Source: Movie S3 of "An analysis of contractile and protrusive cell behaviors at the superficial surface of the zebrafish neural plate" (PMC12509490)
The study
The authors film living zebrafish embryos in the future hindbrain region, at about 10 to 12 hours post-fertilization, while the neural plate narrows toward the dorsal midline and its cells internalize to form the neural keel. They examine how cells at the plate's superficial surface behave, and what the cell–cell adhesion protein Cdh2 (N-cadherin) does there.

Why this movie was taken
It is a close-up within the description of Cdh2 at the superficial surface. The embryo carries a transgene for fluorescently tagged Cdh2 (called Cdh2-GFP); no other treatment is mentioned. Single panel, grey scale: brighter means more Cdh2-GFP. The view is from the dorsal side, looking down on the plate surface by confocal microscopy. Yellow and cyan arrowheads were added by the authors to mark places to watch. Frames are 6 s apart; no clock is printed, and the exact stage of this clip is not given. Scale bar 5 µm.

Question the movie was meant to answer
How is Cdh2 distributed along the borders between neighbouring cells, and does that distribution change over time?

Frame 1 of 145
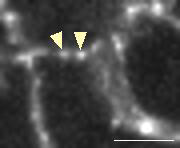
Neighbouring cells at the surface of the neural plate are held together here by Cdh2, whose extracellular domains bind Cdh2 on the adjoining cell. From other work, its cytoplasmic tail connects through catenins to actomyosin, so clustered cadherin can both hold a border together and transmit the tension that shrinks or remodels it. Such borders have to be strong yet changeable, because cells in this tissue shrink their exposed surfaces and internalize as the plate narrows. The movie asks whether Cdh2 is spread evenly along borders or gathered into clusters, and whether that pattern shifts over seconds to minutes.

At the start, Cdh2 is already uneven. Cdh2-GFP outlines the cells while their interiors stay dark, and along the marked border it concentrates in two puncta about 1.5 µm apart, joined by weaker signal. Other borders are also beaded, and Cdh2 is enriched at several places where borders meet, including a very bright accumulation beside the scale bar. Between two larger cells, a narrow profile about 2 µm wide carries hazy signal between its edges; it may be a cell with a small exposed surface, or a membrane sloping through the optical section. A single frame cannot show whether the puncta are stable, moving or merging.

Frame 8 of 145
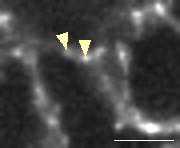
Over these 42 s the two marked Cdh2 clusters persist as separate structures while the border carrying them bends. They stay about 1.5 µm apart, so they are not merging, and they move with the membrane rather than sliding along it. The cluster nearer the narrow profile stays bright and now sits at a kink pushed slightly into the cell below. Its partner dims, and the stretch from there to the far corner fades too. Cadherin may be dispersing or being internalized there, but membrane tilting out of the focal plane would look similar.

The cell below is changing shape: its far side border swings inward by roughly 1 µm, narrowing its exposed surface away from the marked border. That border also broadens, so part of it probably slopes through the section. Such movement would fit actomyosin tension acting across adhesions, though neighbours could be pushing. Meanwhile, the very bright accumulation stretches from a round spot into a streak along its border, so clusters can change shape within a minute.

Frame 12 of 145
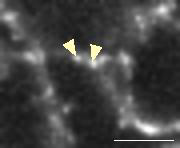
The marked border keeps its Cdh2 in discrete clusters while the surrounding membranes move, and the cluster that had been fading recovers. That cluster is faint and diffuse for the first 12 s, then tightens into a bright spot by the end, still about 1.4–1.5 µm from its partner. The earlier dimming was therefore not lasting loss. Cadherin may have regathered from adjacent membrane, or the border may simply have tilted back into focus; intensity alone cannot separate these.

Both clusters travel nearly 1 µm in 24 s toward the narrow profile, along with their border, so most of this motion is tissue movement rather than cadherin sliding within the membrane. The cell below continues to narrow as its far side border swings inward by a similar distance while the opposite side moves much less, consistent with ongoing contraction or pushing by neighbours.

On that moving border, a bulge of Cdh2 resolves into a small punctum toward the cell interior, possibly an endocytic vesicle or a membrane fold.

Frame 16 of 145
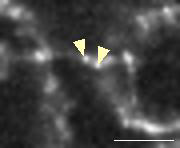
The stretch of border between the two marked Cdh2 clusters is now shortening, so the earlier view that they simply ride along at fixed spacing no longer holds. Their separation falls steadily over these 24 s, from about 1.4 to 1.1 µm, without a clear pause. The cluster farther from the narrow profile covers about twice the distance of its partner, while the neighbouring three-cell corner ahead of them barely moves. Local actomyosin contraction pulling on cadherin would produce this, though the membrane could also be buckling or tilting. The clusters stay distinct; the farther one blurs, then ends as a compact spot, another fluctuation rather than clear recruitment. A third, weaker focus lies roughly 0.8 µm beyond the nearer cluster, toward the narrow profile, so the marked pair belongs to a longer row of cadherin along this border.

The corner at the other end of this border follows in the same direction, and its Cdh2 gathers from a broad patch into a more compact accumulation. The upper part of the cell below narrows further, by up to about 1 µm, while Cdh2 along its far side border becomes hazier. The small inner punctum blurs away, so whether it was a vesicle or a membrane fold remains open.

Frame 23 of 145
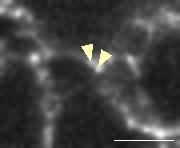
The marked stretch of border shortens again, bringing its two Cdh2 clusters from about 1.1 µm to roughly 0.8 µm apart. The approach is gradual and slows after about 24 s, continuing the steady shortening already under way rather than adding a separate step. Over the last 20 s or so, the kink beside the nearer cluster sharpens as that cluster moves slightly, about 0.2–0.3 µm, into the cell below. Tension from that cell's actomyosin on the adhesion is a plausible cause, though compressed membrane could also buckle. The other cluster weakens to a faint shoulder on its brighter partner. They are nearing each other without clearly merging.

The cell below re-expands: the lower part of its far side border swings outward by about 1 µm, and the opposite border also shifts outward. The earlier narrowing was therefore reversible rather than sustained contraction. At the far corner, the main Cdh2 accumulation becomes round and retreats about 0.5 µm from the marked border, leaving weaker signal behind, so cadherin may be redistributing among the borders that meet there.

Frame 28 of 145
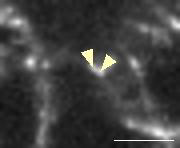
The marked Cdh2 clusters now read as one short continuous band rather than a bright spot with a shoulder, so they may be coalescing. Their spacing stays near 0.8–0.9 µm for most of these 30 s and ends near 0.75 µm, about the width of a single small spot in this movie. The shortening has therefore slowed, and from here blur could join two clusters that remain distinct; small changes in spacing can no longer be read as pulls or pauses.

At the far corner, cadherin separates into two accumulations. The weak signal left behind earlier condenses within 12 s into a small punctum, which persists and then moves almost 1 µm toward the cell below. The round accumulation moves about half as far and ends about 1.3 µm away. New clustering is likely, though membrane entering focus could contribute.

The cell below keeps widening on its far side, continuing its relaxation. Within the narrow profile, the haze clears partly, fitting a membrane whose tilt is changing.

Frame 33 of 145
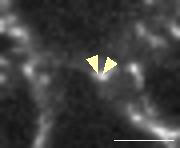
The two marked Cdh2 clusters have come close enough to read as a single compact peak with faint flanks, strengthening the case for coalescence. Their spacing is now below about 0.75 µm, less than a single small spot's blurred width, so neither the remaining distance nor the timing of any final approach can be read, and merging remains unproven. The pair shifts about 0.6 µm in the direction of the cell below, but the neighbouring streak and the far corner move similarly, so this is mostly shared tissue motion rather than deepening of the kink.

The narrow profile loses its clear outline: its edge facing the cell below fades into haze, and Cdh2 on its opposite edge is confined to a short upper segment. Either its surface is shrinking or tilting, or cadherin is clustering. New puncta appear at its lower end within 12 s and persist, beside the brightest streak.

At the far corner, both accumulations move with the tissue, the smaller one farther, so they part from about 1.3 to 1.6 µm as the round one dims. The cell below widens only a little more.

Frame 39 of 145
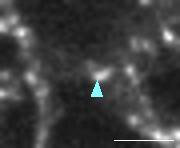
The two marked Cdh2 clusters now behave as one adhesion cluster: no gap reopens between them over these 36 s, and the authors replace their paired arrowheads with a single one. That strengthens the case for coalescence, although blur could still hide two assemblies side by side. Shortening of the border between them probably carried the cadherin together, after which binding within the membrane could hold it as a unit.

The joined cluster is not a compact spot. By the end it is a streak about 1.5 µm long, pointing toward the narrow profile, while a faint arm on the other side marks the kinked border. Tension along the membrane could stretch it this way. However, the streak runs where a third focus lay beside the pair earlier, a place since largely covered by an arrowhead, so it may include cadherin that was already there. Many puncta also sharpen in the last frame, so its final brightening need not mean recruitment.

Elsewhere, the streak on the narrow profile's opposite edge shrinks toward a punctum, and the brightest border breaks into distinct foci. The far corner's two accumulations stay about 1.5–1.6 µm apart, so not every neighbouring pair merges.

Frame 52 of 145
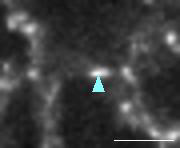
The joined Cdh2 cluster holds as one adhesion for another 78 s, so the coalescence looks lasting. It keeps its overall signal while the far corner's accumulation dims, and brightens only briefly at the end; this is retention of cadherin rather than clear further gathering. The cluster does not round up: its streak stays about 1.5 µm long and gradually turns toward the line of the border as the faint arm and kink disappear. Tension straightening the membrane would explain this. Its gap to the nearest punctum on the narrow profile hardly changes, so shortening has paused there.

The cell below narrows again, by up to about 1 µm at its lower end, both side borders moving inward there, so its surface seems to pulse rather than shrink steadily. At the far corner, the two accumulations part to about 2 µm as one stays compact and the other draws into a thin oblique streak. Cadherin there is probably being pulled apart with the moving membrane, even as it stays together on the marked border.

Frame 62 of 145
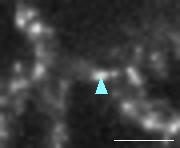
The joined Cdh2 cluster proves less unified than it looked: over these 60 s it becomes a brighter body with a smaller satellite about 1.1 µm away, toward the narrow profile. It first draws out in that direction and dims, then pinches unevenly, with the satellite distinct only in the last 12–18 s. This tempers my earlier view that coalescence was lasting. A weak bridge remains, so this may be partial splitting under tension along the border, or sharper focus separating assemblies that never fused; whether the satellite is one of the original pair, or comes from the third focus seen beside them earlier, is unclear.

Elsewhere cadherin consolidates. At the narrow profile's lower end, two foci and their haze gather into a stronger accumulation, which draws from about 3.3 to 2.3 µm from the punctum along that edge, consistent with local shortening. The cell below narrows only slightly, by up to about 0.5 µm: its far side border moves inward, but much of that is shared tissue drift. At the far corner, the oblique streak breaks into faint haze while its compact neighbour brightens, possibly by redistribution or changing membrane tilt.

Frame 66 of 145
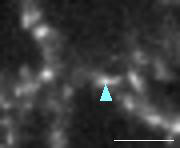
The joined Cdh2 cluster does not split further. Over these 24 s its satellite blends back into a short arm, still about 1 µm from the brighter body, so the pinch seen earlier was a fluctuation rather than the start of separation. The body itself dims slightly, perhaps through tilt or partial masking by the arrowhead.

The marked border moves as a unit: the cluster, the streak on the narrow profile's edge and the far corner all shift about 0.6–0.7 µm in the direction of the cell below. The narrow profile's lower end does not follow and moves slightly the other way, so its gap to the cluster falls from about 3.4 to 2.7 µm. The membrane between is therefore being brought together by tissue motion against a part that stays behind; local actomyosin tension or squeezing by neighbours could contribute.

At the far corner, the haze left from the oblique streak condenses within 12–18 s into a faint round punctum, and its neighbour becomes more compact and brighter after some flicker. They travel together, staying about 2.3 µm apart, which fits cadherin reclustering on a moving membrane, though improved focus could contribute.

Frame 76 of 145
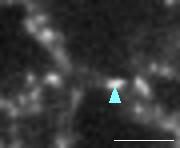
The marked Cdh2 cluster now gathers into a compact, brighter bar. Its satellite stands out once more early on, then is drawn back into the body within about 30 s, and the whole shortens from about 2 to 1.5 µm. The brightest border beside it meanwhile blurs into haze, so a general gain in focus is unlikely. Membrane shortening, with cadherin binding holding the joined parts together, is a plausible cause. The cluster moves about 0.8 µm toward the narrow profile. Most of this is shared tissue motion, but the cluster outruns the streak on that profile's edge, closing the gap from about 2.4 to 2.0 µm. It also draws away from the far corner's accumulation, so one side of the cluster shortens while the other lengthens.

A second pair of Cdh2 patches, on the upper side of the narrow profile, sharpens into puncta and closes from about 1.9 to 1 µm without merging, suggesting that gathering is not unique to the marked site.

At the far corner, the border from above swings toward the marked border by over 1 µm, leaving the compact accumulation beside it. That cadherin is therefore probably not fixed at the moving corner, though tilted membrane may still connect them.

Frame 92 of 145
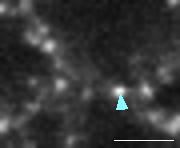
The marked Cdh2 cluster keeps condensing over these 96 s, changing from a bar about 1.5 µm long into a compact spot near 1.1 µm. Most of the change comes in the first 18–24 s and the rest gradually, with no new split. Continued shortening of the membrane, with cadherin binding holding the clustered molecules together, would explain it.

The membrane on either side changes separately. The far corner's accumulation first recedes from the cluster, from about 5.2 to 5.8 µm, then closes to 5.0 µm over the last minute, mostly by moving toward it. The streak on the neighbouring edge of the narrow profile contracts, yet its gap to the cluster dips only to about 1.9 µm before reopening to 2.2 µm. Compaction within the cluster is therefore not simply shared by its neighbours.

The cell below narrows again: its far side border moves inward by about 0.8 µm, mostly after the first 30 s. Cadherin at that border's upper end condenses into a faint punctum while the rest fades, so gathering or tilt could both contribute.

At the narrow profile's lower end, a punctum first nears the marked cluster, then in the last 30 s dims and appears to shift back toward the brightest accumulation; one focus fading as another appears would look similar. The second pair stays about 1 µm apart, blurring together only at the end.

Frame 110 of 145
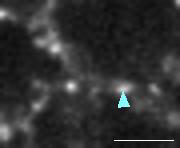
The marked Cdh2 cluster loosens over these 108 s. It stays compact for the first 36 s or so, then dims and gains hazy flanks, ending as a band nearly 2 µm long around a small core, so the compaction noted earlier was not a final state. Cadherin may be dispersing along the border or being internalized. However, the narrow profile's neighbouring streak and its very bright lower end fade over the same period, so this part of the surface may instead be tilting or sinking out of focus. The gap between cluster and streak also reopens, from about 2.2 to 2.8 µm within a minute, before easing to 2.6 µm, so the shortening gained there earlier is lost. A small punctum stands apart from the lower accumulation midway and then fades too.

The far corner does the opposite: its accumulation first elongates toward the border from above, with visible signal linking them, then rounds up and brightens within about 20 s. That supports a tilted membrane connecting the two, as suspected. It also closes on the marked cluster, from about 5 to 4.4 µm, so this longer stretch of border is probably shortening while its two ends gain and lose clustering independently.

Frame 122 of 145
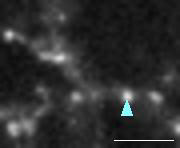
The marked Cdh2 cluster regathers, so its earlier loosening was temporary. Within 12–24 s the hazy band tightens into a bright spot under 1 µm long, then stays compact for the rest of these 72 s. Cadherin may be reclustering along the membrane, but the neighbouring streak and later the narrow profile's lower end also brighten, so this part of the surface has probably returned toward focus; that makes lasting dispersal or endocytosis less likely. The far corner's accumulation meanwhile dims, again showing that the border's two ends vary separately. They stay about 4.2–4.3 µm apart as both drift by 0.7–1 µm, so the shortening has paused.

On the border reaching the corner from above, two Cdh2 foci alternately separate and blend, ending as one uneven bar about 2 µm long. A punctum farther along the same edge moves about 0.6 µm closer to the bar beyond the shared drift, which fits local shortening. The membrane leading away from this bar breaks into haze and a small punctum, possibly as it tilts.

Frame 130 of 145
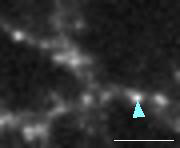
Membrane between the marked Cdh2 cluster and the streak on the narrow profile's edge shortens again, having lengthened a few minutes before. The gap falls from about 2.3–2.4 to 2.0 µm, nearly all in the first 18–24 s, then barely changes. A brief pull and hold would fit pulsed actomyosin tension. The cluster moves about 0.8 µm, as does the far corner, in step with the tissue, while its partner on the narrow profile moves only half as far. The approach therefore comes from the streak lagging, so tissue being carried against a slower neighbour would explain it as well as local contraction. The cluster stays bright but draws out an oblique arm back toward the far corner, as if membrane behind it were under tension or tilting into view.

Between the far corner's accumulation and the cluster, faint haze condenses within 6 s into a punctum, then travels with its neighbours at nearly fixed spacing; recruitment or focus could explain it.

The bar on the border from above loosens into a dimmer, lobed patch, and the punctum farther along that edge ends about 0.5 µm farther from it, so the shortening noted there was reversible. The narrow profile's lower end fades, probably partly by leaving focus and the field.

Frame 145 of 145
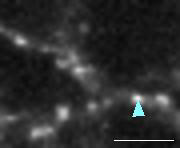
The marked stretch of border shortens a little more and then holds: the far corner's Cdh2 accumulation closes on the marked cluster from about 4.2 to 3.9 µm within 30 s, then spacing stays level for the last minute. Intermittent actomyosin tension would fit this. The cluster meanwhile loses its oblique arm and ends compact, while the gap to its partner on the other side reopens slightly, from about 2.0 to 2.1–2.2 µm, so most but not all of the recent gain there is kept.

Clearer gathering occurs beyond the far corner. A hazy streak on the border leading away from it condenses over about 80 s into a bright, compact spot, while membrane alongside fades. Recruitment from neighbouring membrane is plausible, though tilt could contribute.

On the border from above, the lobed patch sharpens to one main focus, with a faint sheet reaching toward the marked border, supporting a sloping membrane link.

Over the 14 min, Cdh2 thus remains clustered, but clusters approach, condense and loosen; only some approaches persist, and this movie cannot show what drives them.

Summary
Cdh2 binds Cdh2 on the neighbouring cell; from other work, catenins link it to actomyosin, so adhesions can hold a border while transmitting tension. Here Cdh2 stayed clustered while borders bent, shortened, lengthened and drifted.

At 0 min, two marked clusters lay about 1.4–1.5 µm apart. They held that spacing for about a minute, then approached steadily to about 0.9 µm by 2 min and could no longer be separated from about 2.7 min. By 3.8 min they behaved as one, a bright streak at 5.1 min that probably also took in a third focus beside them. A satellite briefly stood out near 6 min, then was drawn back in by 7 min. The cluster compacted to about 1.1 µm by 9 min, became hazy by 11 min and was compact again by 12 min, the last two changes partly reflecting focus. The distance to the far corner's cadherin rose and fell by 0.5–1 µm over one to two minutes at a time, with net loss from about 5 to 3.9 µm; the gap to the narrow profile's streak swung between about 1.9 and 2.8 µm. The cell below narrowed and widened reversibly early on. Actomyosin tension is a plausible driver, since surface constriction in this tissue depends on myosin II and Cdh2 (PMC6372647), but myosin was not imaged here.

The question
Cdh2 is distributed unevenly: bright puncta and short streaks, some where borders meet, are separated by weaker or undetectable signal (frames 1, 52, 92 and 145). The pattern changes over seconds to minutes. The marked clusters approach and apparently coalesce (frames 1, 16, 23 and 39), condense (frames 76 and 92), and fluctuate in shape (frames 62 and 110). Other pairs remain separate.

The movie answers clearly that Cdh2 is clustered and its pattern dynamic. It answers only partly how this happens: close clusters cannot be resolved, tilt and focus alter brightness, and shortening membrane cannot be fully separated from cadherin moving within it.

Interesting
1. Spacing between neighbouring clusters shortens and lengthens reversibly over one to two minutes, and the two sides of the marked cluster can change in opposite directions (about 7 to 8 min). Only some shortening is kept. In other tissues, pulsed contraction needs a ratchet, such as removal of membrane by endocytosis, to make shortening last (PMC7043108); here the merging of clusters might help. I am fairly confident of the reversals, not of the cause, because shared tissue motion accounts for part of several approaches. Imaging myosin and membrane alongside Cdh2, with laser cuts or acute myosin inhibition, would test it.

2. Clusters along one border vary independently: from about 9 to 11 min the marked cluster faded while the far corner's brightened, and the reverse followed. Cadherin turnover may be local, but uneven tilt could mimic this; confidence is low to moderate. Fast z-stacks with a membrane reference, plus photobleaching or photoconversion of single clusters, would separate them.

3. The side borders of the cell below, nearly continuous at first, are largely replaced by isolated puncta by 9–14 min. Adhesion may become more focal as exposed surfaces remodel. However, signal across the whole field falls by about a third over the movie, so bleaching or focus drift could hide weak membrane signal while bright clusters remain visible; confidence is low. Volumetric imaging with a membrane marker and tracking until internalization would test it.

